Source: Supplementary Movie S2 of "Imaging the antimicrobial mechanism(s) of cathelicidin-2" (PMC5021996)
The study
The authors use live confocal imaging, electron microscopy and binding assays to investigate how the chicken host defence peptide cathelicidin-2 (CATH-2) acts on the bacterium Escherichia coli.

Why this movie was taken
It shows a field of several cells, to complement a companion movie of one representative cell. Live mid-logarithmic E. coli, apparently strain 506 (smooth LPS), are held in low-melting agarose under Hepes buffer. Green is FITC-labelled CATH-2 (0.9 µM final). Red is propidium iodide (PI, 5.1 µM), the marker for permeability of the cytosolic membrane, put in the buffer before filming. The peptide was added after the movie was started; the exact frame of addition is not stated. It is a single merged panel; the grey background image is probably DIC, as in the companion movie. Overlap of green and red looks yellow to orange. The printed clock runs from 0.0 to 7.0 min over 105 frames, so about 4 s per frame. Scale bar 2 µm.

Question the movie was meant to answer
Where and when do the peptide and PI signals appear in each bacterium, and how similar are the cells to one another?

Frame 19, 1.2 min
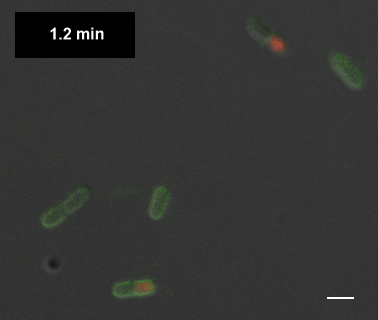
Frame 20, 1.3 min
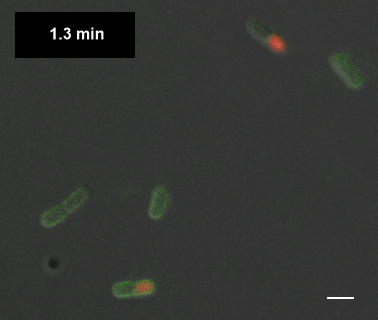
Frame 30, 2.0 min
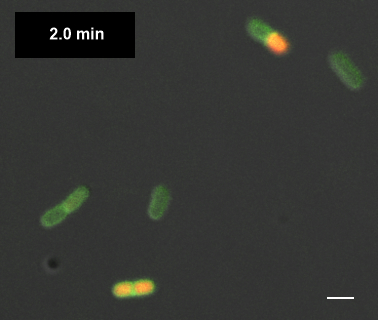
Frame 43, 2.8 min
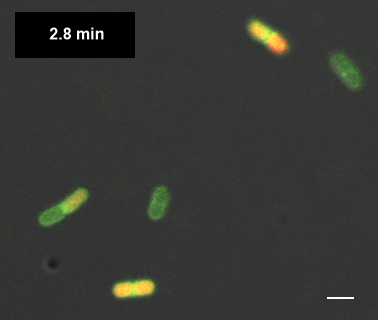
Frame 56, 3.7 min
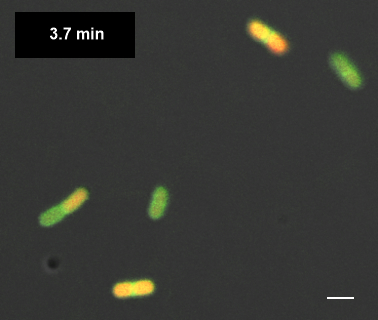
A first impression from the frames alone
Sister compartments fail separately, with delays from about 0.3 to 1.5 min. In all three dividing cells one daughter becomes PI-positive while the other stays PI-negative, with a sharp boundary at mid-cell. The delays differ widely between pairs. Sealed septal membranes probably make each daughter its own unit. Because sisters share age, genotype and nearly the same peptide exposure, the delay suggests a chance nucleation event or a difference between the daughters, such as pole age or local membrane composition.

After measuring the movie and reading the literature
Joined daughter bacteria lose their barrier separately
In all three E. coli cells with a visible waist in one movie, an antimicrobial peptide made one daughter leaky to a dye about 0.4, 1.1 and 1.6 minutes before its still-attached twin, and the dye stopped at the waist.

A bacterium about to divide contains two daughters joined at a waist. Does a membrane-attacking peptide breach such a pair as one cell or as two? Two decisive tests are impossible here: there is no free cytoplasmic tracer to prove sealing, and no lineage to assign poles. The evidence is three cells in one field.

In 3 of 3 waisted cells of Movie S2, whose waists precede any peptide signal, propidium iodide (PI) lights one daughter first and stops at mid-cell. After subtracting green carry-over, the second daughter follows 5-6 frames later in the bottom pair, 15-19 in the top and 22-25 in the left: about 0.4, 1.1 and 1.6 min over fifteen threshold and correction choices. Shortly before the second failure its PI is 3% or less of its twin's, with an edge close to optical blur. Of two cells without a visible waist, one fills symmetrically; the other has a 3-5 frame graded asymmetry and a mid-cell green focus.

Movie S1 is no replicate: its noise texture matches the bottom pair of S2 frame by frame. Its separate PI panel does exclude a colour-merge artefact for that cell.

The best reading, at about 75%, is that these daughters' cytoplasms were already separated, or nearly so, and each inner membrane gave way at its own time. Against it, PI sticks to nucleic acid, and 2 of 3 late daughters are brighter on the septum side as they fill; only the left fills evenly. Spill or blur could cause that, but a leak through the septum is not excluded. Peptide signal before failure is higher in the first to fail in only 1 of 3 pairs. Why one daughter goes first is untested, and re-pairing at random gives p = 0.6, so independence of sisters is not shown.

In 2 of 3 pairs green rises nearly together in both daughters although PI does not, hinting at shared peptide loading and private PI entry. The bottom pair supports this weakly and permutation within the three cells does not support it, so it stays tentative.

The source paper displays and plots one of the three pairs in Fig. 2 without comment in the passages read; its stated first PI at 93 s suits the late daughter, while its panel shows PI at 69 s. LL-37 papers opened report early attack on septating cells and uneven uptake between cells, not attached sisters. Sochacki 2011 could not be opened. The effect is real, largely expected from septation, and new only in its measured spread.

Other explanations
1. Shared cytoplasm with PI trapped on the nearest nucleoid. For: PI binds nucleic acid; graded asymmetry in the right unwaisted cell. Against: late-to-early PI 0.03 or less in 3 of 3 waisted cells versus 0.22 in the right cell, and delays to 1.6 min. Not excluded without a tracer. About 15%.
2. The late sister is breached by, or fills from, its twin through the septum. For: septum-side excess in 2 of 3 late sisters, and in the right cell. Against: even filling in the left pair; long lag before onset in the top and left pairs. This can coexist with separate compartments; about 15-20% as the main source of the late signal.
3. Focus, display scaling, clipping or bleed-through. Carry-over and clipping exist, but carry-over was subtracted and the separate PI panel of S1 shows the same step for the bottom pair. About 2%.
4. Uneven peptide dose or arrival. Green does not rank the sisters consistently. Tilt and focus prevent full exclusion. 5-10%.
5. Pole age or another systematic daughter difference versus chance: untestable here.

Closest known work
Nearest: PMC5021996 itself (passages and Fig. 2 opened): one of these three pairs shown and plotted, not discussed. What is left as new is the measurement in the other two pairs, the spread 0.4-1.6 min, and the comparison with two unwaisted cells.
PMC6298785, Snoussi 2018 (passages opened): abrupt LL-37 translocation with a ~30 min spread between cells, related to initial length; mini-cells absorb more slowly than neighbouring mother cells. Same: timing varies unit by unit. Differs: no attached sisters compared in the passages read.
PMC5509375 (passages opened): septating cells are permeabilised earlier; peptide spreads from the septal region through the periplasm. Differs: outer membrane, whole cells.
PMC11774018 (passages opened): dividing cells more susceptible to LL-37; no sister comparison in passages.
PMC13420454, PMC13628624, PMC6338858, PMC8880245 (word searches only): no sister comparison found.
PMC3080975 (believed to be Sochacki 2011): not in the open collection, unread; it may contain half-cell events.
PMC3182251 (word search): nothing useful on septal sealing.

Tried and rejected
Sister correlation: PI onsets of sisters are not detectably closer than random pairings (3 pairs p = 0.6; 5 cells p = 0.14); too small to show either dependence or independence. Green synchrony within waisted cells: not significant (p = 0.6 and 1.0). Pre-PI green as predictor of PI onset over 10 compartments: Spearman 0.57, p = 0.09, opposite to a dose effect and confounded by focus and by treating sisters as separate points; rejected. Even filling of all late sisters: not upheld, holds in 1 of 3. S1 as replicate: rejected, same recording. Raw red thresholds: rejected, they date the left pair too early. Search 38 was refused because the allowance was used up, so the literature search is incomplete.

